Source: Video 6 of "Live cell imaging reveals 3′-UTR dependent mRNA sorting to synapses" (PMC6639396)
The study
The authors film single RNA granules in dendrites of cultured rat hippocampal neurons with the MS2 system, and test what the 3′-UTR of Rgs4 mRNA, neuronal activity and the RNA-binding protein Staufen2 do to their transport.

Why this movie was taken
It is one of the example movies used to describe how reporter granules behave in dendrites. The neuron, 14 days in culture, was transfected with a reporter mRNA (LacZ, MS2 stem-loops, Rgs4 3′-UTR) and with tdMCP-GFP, a GFP-tagged protein that binds the stem-loops and carries a nuclear localization signal to draw excess into the nucleus. No drug treatment is mentioned. Single panel, one channel, shown as dark signal on a light background: dark dots are GFP-labelled granules. The arrowhead marks the granule the authors follow. Spinning disk, 63x, 36 °C. The printed clock runs from 0 to 59.701 s over 391 frames, about 0.15 s apart; playback 4x real time. Scale bar 10 µm. The position of the cell body is not labelled.

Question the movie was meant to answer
How does the marked granule behave along the dendrite over about one minute: does it move, and if so where, and how steadily?

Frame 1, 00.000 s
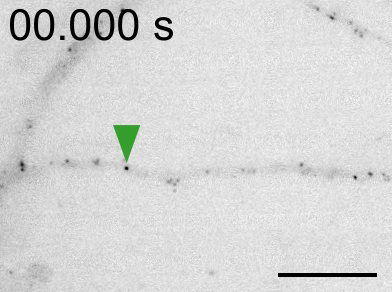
Hippocampal neurons send selected mRNAs into their dendrites, packaged with RNA-binding proteins as granules, so that proteins can be made near synapses. Here the cargo is a reporter: a LacZ message carrying the Rgs4 3′-UTR, the region that may hold its transport instructions, plus MS2 stem-loops. Many tdMCP-GFP molecules bind those loops and turn each RNA particle into a compact spot, while the nuclear localization signal draws unbound protein out of the dendrite; the faint haze outlining the shaft is probably what remains.

From other work, kinesins and dynein carry such granules along microtubules, which in dendrites run in both orientations, so one granule can go either way, reverse, or stall when tethered or when motors disengage. The minute ahead tests which of these the marked granule does.

At the start, reporter RNA is already spread along this thin dendrite as separate granules and small clusters. The marked granule is among the most intense, about 10 µm from a bright pair where the dendrite meets or crosses a thicker, blurrier process. Its intensity may mean several RNAs, or just sharp focus. It sits clear of its neighbours, so it should be traceable, but one frame cannot tell a moving granule from an anchored one, nor which direction leads to the soma.

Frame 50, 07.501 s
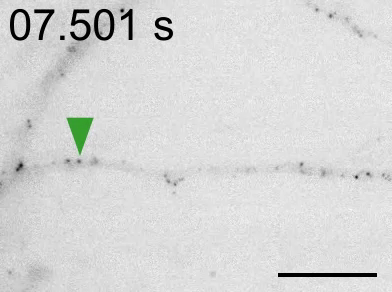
The marked granule is actively transported, and it reverses within seconds. It first runs about 8 µm toward the junction with the thicker process, at roughly 2 µm/s, slowing to about 1 µm/s near the end of the run. By 5 s it is about 2.5 µm short of the bright pair there. It then turns back, covering some 3 µm by 7.5 s and speeding up again.

Such long, directed runs fit motor transport rather than diffusion. The neighbouring granules hardly shift, so the dendrite is not carrying everything along. The granule passes two of these neighbours and, on its return, passes one again, so they neither block nor capture it. A second, much fainter granule is also moving: from about 1.6 s it runs steadily away from the junction at roughly 3 µm/s, covering some 16 µm by 7 s, so fast transport here does not require an intense granule.

The turn could be a handover between dynein and kinesin, or one motor type switching to an oppositely oriented microtubule; this movie cannot separate them. The marked granule looks fainter at 7.5 s, probably from motion blur or a focus change rather than RNA loss.

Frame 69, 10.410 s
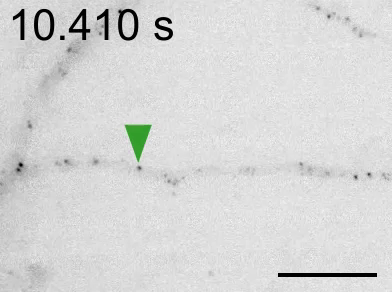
The marked granule makes a long, steady run back along the dendrite. It covers about 6 µm in 2.9 s at close to 2 µm/s, with no visible pause or back-step. That brings it past where it started, to about 12 µm from the bright pair at the junction, so the turn near 5 s began a sustained run of over 9 µm, not a brief slip. Such an even pace suggests one set of motors stays engaged and opposing motors contribute little. Its speed is similar to that of the fast part of the outbound run, which does not reveal which motor is pulling.

The granule passes its second neighbour at about 8.4 s without slowing, while that neighbour stays put. It is intense again from 8.4 to 9.9 s at much the same speed, so the fainter signal at 7.5 s was probably a focus change rather than motion blur or RNA loss. Ahead, roughly 3 µm away, lies a cluster of largely stationary granules.

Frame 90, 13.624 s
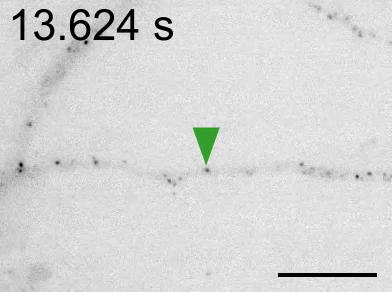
The marked granule keeps running in the same direction and passes straight through the stretch of dendrite holding the granule cluster. It covers nearly 7 µm in 3.2 s, ending about 18.5 µm from the bright pair at the junction, so this run since the turn near 5 s now reaches 16 µm. It moves at just under 2 µm/s on approach, does not stop alongside the cluster between about 12 and 12.6 s, and then speeds up to roughly 2.6 µm/s.

The granule travels along one edge of the cluster, whose members stay behind in place. Those RNAs are probably tethered or off their microtubules, while the marked one remains on a track beside them. A site that retains some granules therefore need not stop one with engaged motors. The speed-up could reflect less crowding or drag beyond the cluster, but this is a guess.

Residents are not permanently fixed, however. Back near the junction, the first neighbour the granule had passed slides about 1 µm toward the junction between roughly 10.4 and 11.3 s and then settles again, as if briefly pulled by a motor or released from a tether.

In the thicker process, another intense granule appears to move toward the junction, though the clock partly hides it.

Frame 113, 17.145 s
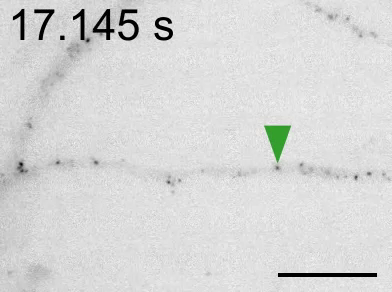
The marked granule's motors stay engaged, carrying it another 7 µm in 3.5 s at a nearly constant 2 µm/s. The speed-up seen past the cluster fades within the first second, so it looks more like ordinary variation, or brief relief from crowding, than a lasting change in motors. The granule is now about 26 µm from the junction pair, making this run more than 23 µm in roughly 12 s without a visible pause. From other work, a single kinesin-1 runs only about a micron before detaching, while the kinesin-3 KIF1A and dynein with dynactin and BICD2 average roughly 3 to 6 µm in vitro [PMC9871336, PMC4158905]. Even against these, this run is long, so a team of motors probably holds the granule on its track.

Between about 15 and 16 s the granule slips past a group of fainter granules without slowing. They do not follow, so transport remains selective for this granule. Another, denser stretch of granules begins about 2.4 µm ahead.

In the thicker process, the granule I described as approaching the junction makes no further progress, so it is either paused or was only jittering.

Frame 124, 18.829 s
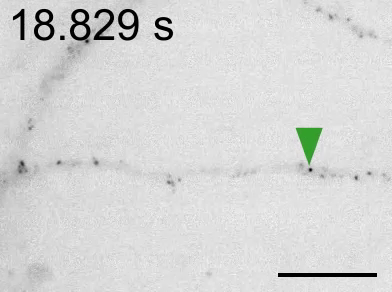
The marked granule's motors carry it into the dense stretch of granules without a clear pause. It covers about 3.3 µm in 1.7 s, still averaging close to 2 µm/s, and passes the first resident granules at about 18.3 s. It is now roughly 29 µm from the junction pair, so the run since the turn exceeds 26 µm. The last 0.3 s looks slower, perhaps 1.4 µm/s, but that is too short to separate from measurement error. It could be ordinary variation or the start of a slowdown among the residents.

The granule is also markedly more intense at the end. Sharper focus, or overlap with a fainter resident at that spot, is more likely than RNA being added within a fraction of a second.

In the thicker process, a spot near the junction resolves into two from about 17.8 s. These are probably two neighbouring granules jostling or coming into focus, as division of one granule cannot be established here.

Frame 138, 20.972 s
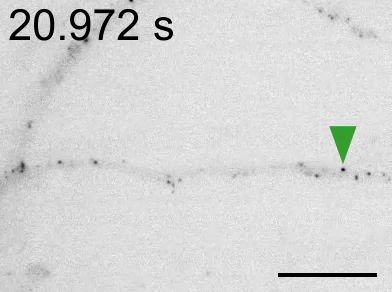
The marked granule's motors briefly falter and then recover. Between about 18.8 and 19.6 s the granule creeps at roughly 0.9 µm/s, so the slowing hinted at in the last note was real. It then returns to about 2 µm/s until at least 20.7 s. It never clearly stops or backs up, and now lies about 32 µm from the junction pair, some 30 µm into the run since its turn.

The slow phase comes just before it passes another resident granule, and speed returns around the passage. Crowding, an obstacle on the microtubule, or brief drag from opposing motors could each explain this; one coincidence cannot choose. The resident itself shifts about 0.5 µm the other way, so it is not rigidly fixed.

The marked granule remains intense after leaving that spot, making sharper focus likelier than overlap as the cause of its earlier brightening. In the thicker process, the two resolved spots draw close again, consistent with jostling neighbours.

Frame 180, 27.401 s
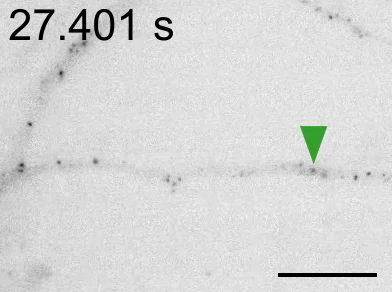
The marked granule reverses a second time, ending its run away from the junction. It slows from about 1.4 to 0.7 µm/s and turns between about 23 and 24 s, roughly 35 µm from the junction pair. It then heads back, speeding up from about 1.3 to 1.6 µm/s and covering some 5 µm by 27.4 s.

It turns beside two resident granules. Local crowding or microtubule organization may favour switching, but the granule has passed many residents without turning. The gradual slowing and recovery fit one motor set yielding to another, although a switch between microtubules remains possible. The granule fades as it re-enters the dense stretch, probably through defocus, so there its identity rests partly on the arrowhead.

In the thicker process, another intense granule emerges from behind the clock by 25.3 s and travels about 3.5 µm toward the junction in 2.1 s. Fast transport is therefore not unique to the marked granule.

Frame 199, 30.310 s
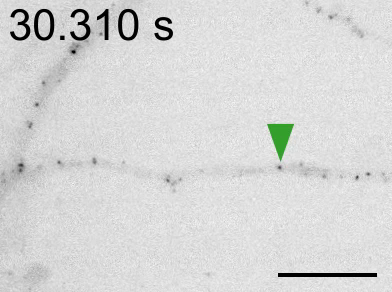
The marked granule keeps heading back toward the junction, but its motors make slow progress among the residents and speed up on leaving them. After the recovery described in my last note, it drops to about 0.9 µm/s from 27.4 to 29.4 s, then reaches about 1.5 and nearly 2 µm/s by 30.3 s, now some 26 µm from the junction pair. It passes the last resident of the dense stretch near 28.8 s, leaving it in place. This slow zone adjoins the one on the outward trip and overlaps it only slightly, both lying near the same edge of the dense stretch. That is compatible with local crowding or an obstacle on the track, but two passages that slow at largely different spots are weak support. The granule regains its intensity as it emerges, supporting defocus over RNA loss.

In the thicker process, the other mobile granule advances about 4 µm toward the junction, mostly near 1.7 µm/s, then slows almost to a stop about 2 µm short of a resident spot. A further intense granule near the clock shifts the same way by about 1 µm from 29.4 s, perhaps starting a run.

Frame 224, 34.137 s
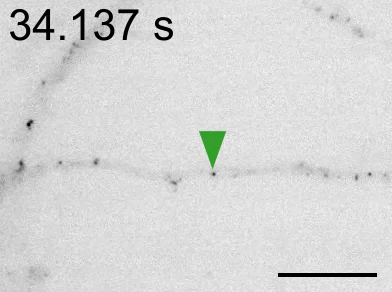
The marked granule's motors keep it moving steadily back toward the junction, covering about 6.7 µm in 3.8 s at roughly 1.8 µm/s, without a visible pause or back-step. Its speed varies between about 1.4 and 2.3 µm/s. It now lies about 19.5 µm from the junction pair, some 15 µm into this run. It dims while passing the faint resident group near 31.5 to 33 s, then regains its intensity alone beyond them, so defocus is likelier than exchange of RNA. It is about 3 to 4 µm from the cluster it passed on its way out.

In the thicker process, two mobile granules appear to converge on the resident spot. The nearly stalled one closes its last 2 µm by about 32.1 s. The one near the clock does start a run, accelerating from about 1 to 3 µm/s, and apparently arrives by 34.1 s, when the site looks intense and lobed. Shared capture by a tether or local track obstacle is possible, but overlap does not establish docking or fusion.

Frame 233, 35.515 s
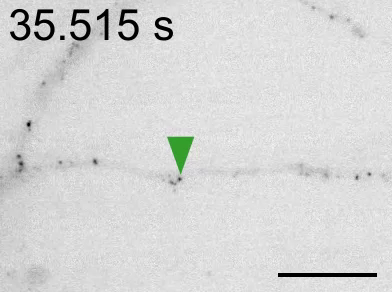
The marked granule's motors carry it back to the cluster at about 2.6 µm/s until roughly 35.1 s, then at about 2 µm/s as it reaches the cluster's near edge, about 16 µm from the junction pair. This matches the pace at which it left the same stretch on its way out, in the opposite direction. Having covered about 3.4 µm in 1.4 s without a pause, it now bends slightly toward the cluster, probably following a curved track. Proximity alone does not show capture; it passed these residents on its way out without stopping.

In the thicker process, one granule leaves the lobed site by 34.6 s and runs about 3.4 µm at roughly 3 µm/s, ending just beside the junction pair. Shared capture, which I raised in my last note, therefore does not hold for every granule there. The fast arrival probably passed straight through, its pace being similar before and after, but overlap leaves open whether another granule departed instead. At least one intense granule stays behind.

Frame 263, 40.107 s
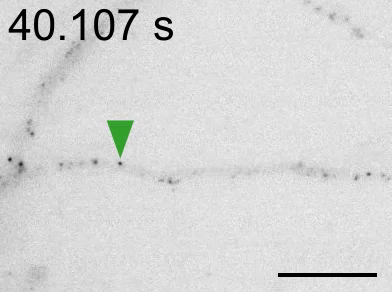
The marked granule's motors carry it through the cluster again but lose pace beyond it. It moves at about 1.7 µm/s past the residents and 2 µm/s until 37.8 s, then slows to roughly 0.4 µm/s by 39.3 s, recovering slightly to 0.7 µm/s. It is now near its starting position, about 10 µm from the junction pair, some 25 µm into this return. Partial motor detachment, opposing motors or an obstacle could explain the slowdown; its next neighbour is still 2.5 µm ahead. The granule overlaps residents from about 35.8 to 36.8 s, whose arrangement looks different afterward, and is faint until 37.8 s, so its identity leaving the cluster rests partly on the arrowhead.

In the thicker process, reversal occurs too. The granule beside the junction runs past it, turns at about 37.2 s and heads back, overlapping the junction pair near 38 s. Probably the same granule then emerges on the other side and reaches the lobed site by 39.5 s, at roughly 2.3 µm/s overall. Meanwhile the intense granule left at that site departs around 38 s, accelerates from about 1.4 to 2 µm/s and reaches the junction's far side while fainter residents remain, so any hold on it was temporary. The two pass within a micron of each other in opposite directions near 39 s, so this process carries RNA both ways at once, by different motors or on oppositely oriented microtubules.

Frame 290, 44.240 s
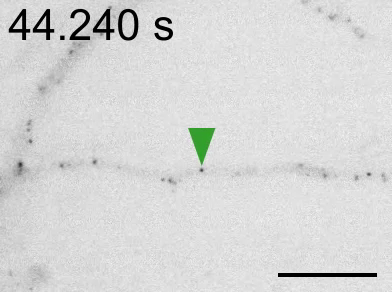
The marked granule reverses a third time, so the slowdown in my last note was the prelude to a turn. Just after 40.1 s, about 10 µm from the junction pair, its motors carry it away again, accelerating from about 1.4 to 2 µm/s. It turns about 2.5 µm from its nearest intense neighbour, so close crowding by visible residents is not required for switching.

The granule covers about 8 µm in 4.1 s without a visible pause, slipping along the cluster's edge again at about 2 µm/s and leaving the residents behind. It then reaches about 2.5 µm/s, some 18 µm from the junction pair. It was also fast here on both earlier passages, in opposite directions, so a local feature such as clearer track now looks likelier than the ordinary variation I favoured at 17 s.

In the thicker process, the granule beyond the junction continues outward and disappears by 41.5 s. The granule that had come back to the lobed site waits beside its two residents until about 41 s, moves on about 1.7 µm farther from the junction, then turns near 42.5 s and runs some 2.5 µm back, passing the residents, which stay. Like the marked granule, it therefore switches direction repeatedly, so bidirectional transport is not peculiar to one granule or one process.

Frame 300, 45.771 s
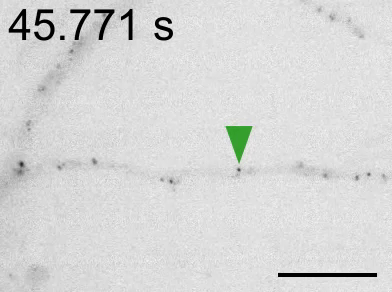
The marked granule's motors keep driving it away from the junction, at a faster pace before easing off. It covers about 3.8 µm in 1.5 s, rising from roughly 2.3 µm/s to near 3 µm/s by 45.3 s, then dropping to about 2 µm/s. It is now about 22 µm from the junction pair and 12 µm into this run, with no visible pause or back-step.

The easing begins as the granule draws level with the faint residents, which stay beside its path. Crowding there is possible, but the granule passed this group at an even pace on its first outward trip, and the brief peak is close to measurement error. Ordinary variation in how the motors share the load explains it equally well.

In the thicker process, the granule that turned back near 42.5 s keeps running toward the junction, moving almost 1 µm at about 2 µm/s by 44.7 s. It fades on the way and then can no longer be distinguished, perhaps through defocus or overlap with the junction pair. The two residents of the lobed site stay behind.

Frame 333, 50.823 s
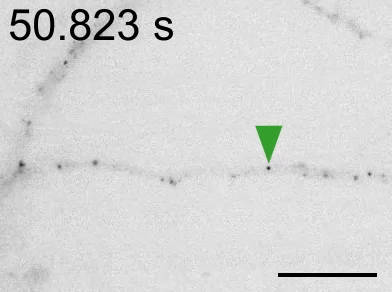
The marked granule pauses clearly for the first time, then resumes in the same direction. Its motors keep it near 2.3 µm/s until about 46.5 s, so the earlier easing was not a steady wind-down. It then slows sharply and creeps only about 0.2 µm between 47.5 and 49.9 s, roughly 24 µm from the junction pair, before moving off again at about 0.7 µm/s. A slowdown therefore need not end in reversal.

The granule stalls just beyond the faint resident group, a little over 1 µm from its nearest dim member, in a stretch it crossed at 1.6 to 1.9 µm/s in both directions earlier, so a permanent obstacle is unlikely. Balanced opposing motors, partial motor detachment or a transient tether could each hold it. It stays compact and hardly drifts, so it probably remains attached to something rather than diffusing freely.

In the thicker process, an intense granule emerges from behind the clock by 49.4 s, overlaps a resident near 50 s and runs on toward the junction, covering almost 3 µm in all at about 2 µm/s and leaving the resident behind.

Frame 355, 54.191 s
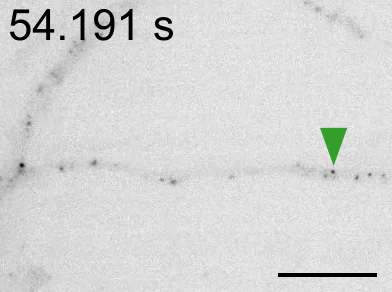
The marked granule's motors re-engage fully after the pause and carry it farther from the junction. The granule covers 6.5 µm in 3.4 s, reaching about 1.8 µm/s straight away and 2 to 2.3 µm/s after 52.5 s. It now lies about 31.5 µm from the junction pair, over 21 µm from its third turn. Regaining its former direction and pace suggests the same motors stayed with it, though motor exchange cannot be excluded.

It enters the dense stretch and crosses both of the adjoining places where it slowed on its earlier passages, this time at full speed. That argues against a fixed obstacle there; variable motor engagement, a passing obstruction or a different track is likelier.

In the thicker process, the mobile granule runs some 7 µm toward the junction, passes one resident near 52 s at about 2.6 µm/s, then slows to roughly 1.4 µm/s on approaching the lobed site, where it overlaps a resident by 54.2 s. An earlier granule also slowed on approach here, hinting at local drag; docking is not established.

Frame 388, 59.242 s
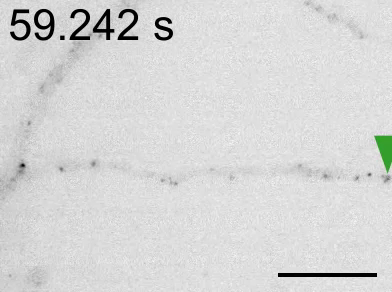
The marked granule's motors lose pace at the place where it reversed near 23 to 24 s, yet this time it continues. It holds about 1.8 to 1.9 µm/s until 55.9 s, then drops to roughly 0.35 µm/s by 57.6 s beside a resident granule about 35 µm from the junction pair. It recovers to around 0.9 µm/s, leaving a granule at the resident's place and reaching about 37 µm, its farthest point yet, near the next resident. Slowing here twice with different outcomes suggests a local hindrance or tether that can favour a turn without dictating it. The two granules overlap around 56.6 s, so identity afterward rests partly on the arrowhead.

Behind it in the same dendrite, a much fainter granule runs the other way from about 56 s, toward the junction at roughly 3 µm/s over some 9 µm. The dendrite therefore carries RNA in both directions at once.

In the thicker process, an intense granule moves on from the lobed site, probably the one that had just arrived. It almost stops from 55.9 to 56.6 s, then accelerates to about 2 µm/s past the junction and is gone by 59.2 s, probably out of the field. A resident stays behind, so here too passage is selective.

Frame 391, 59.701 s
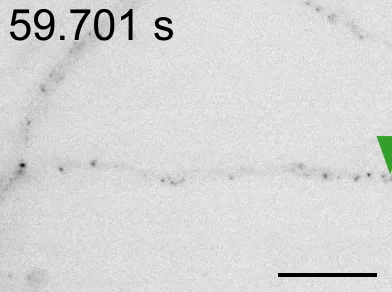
The marked granule is still edging away from the junction as the movie ends, covering about 0.25 µm in 0.46 s, too little to tell slow motor stepping from a stall. It sits at the edge of the field, about 37 µm from the junction pair, with the last resident now just behind it. The two are so close that its identity rests partly on the arrowhead.

Over the minute, the granule travelled roughly 90 µm but ended only about 27 µm from its start. It made long runs, often near 2 µm/s, with three reversals and one clear pause. This shows processive but bidirectional transport, probably by switching between opposing motors or oppositely oriented microtubules. Most neighbours stayed put, so motor engagement seems to differ between granules carrying the same reporter. Without a soma landmark, the net displacement cannot be called outward delivery, and one granule cannot reveal what the Rgs4 3′-UTR contributes.

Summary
Neurons package mRNAs with RNA-binding proteins into granules, which motors probably carry along dendritic microtubules of mixed orientation. Here tdMCP-GFP bound to MS2 loops reports the position of Rgs4 3′-UTR reporter RNA. The marked granule ran about 8 µm toward the junction with the thicker process and turned near 5 s. It then travelled away for more than 30 µm, faltering at about 19 s, and reversed between 23 and 24 s. It ran back about 25 µm, slowed near 39 s and turned just after 40 s. On its last trip outward it nearly stopped from 47.5 to 49.9 s, resumed at about 2 µm/s, slowed near 57 s and reached the field edge still creeping. Most granules in its dendrite stayed roughly in place as it passed, though one shifted about 1 µm and at least two much fainter ones made fast runs, in opposite directions. Several in the thicker process also ran, one of them reversing. Transport is therefore selective at any moment, probably because granules differ in motor engagement or tethering.

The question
The marked granule moves actively in both directions along the dendrite. It travels roughly 90 µm in a minute, yet ends only about 27 µm from its start, farther from the junction. Its motion is processive but uneven: long runs, often near 2 µm/s, are separated by three reversals, several slowdowns and one clear pause. The movie answers the question clearly for this granule, though identity is less certain where it fades or overlaps residents, including the end. The frames at 0, 17.1, 34.1, 45.8 and 59.7 s show the back-and-forth course. Without a soma landmark, it cannot say whether the net movement is outward, nor which motors act.

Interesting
First, the granule often moves near 2 µm/s and passes residents freely. Average run speeds reported for β-actin and Arc mRNA particles in dendrites are about 1.0 to 1.3 µm/s [PMC10946522], so it might be hitchhiking on a vesicle or endolysosome, as actin mRNA can on lysosomes in axons [PMC6890474]. This is a guess; two-colour imaging with organelle markers such as LAMP1, plus acute disruption of organelle motility, would test it.

Second, the granule slowed twice beside the same resident, about 35 µm from the junction, turning once and continuing once. A synapse, tether or microtubule end there might favour switching. Confidence is low with two visits; mapping many tracks against synaptic and microtubule plus-end markers would help.

Third, the longest runs of intense granules in the thicker process, from about 25 s on, went toward the junction, some after slowing at one site. Yet one granule turned beyond the junction near 37 s, probably came back several microns to that site, passing another granule going the opposite way, and turned again near 42.5 s. Both directions are therefore available there, and any bias toward the junction could be chance in a handful of granules. Longer imaging with the soma identified and microtubule polarity mapped would test it.

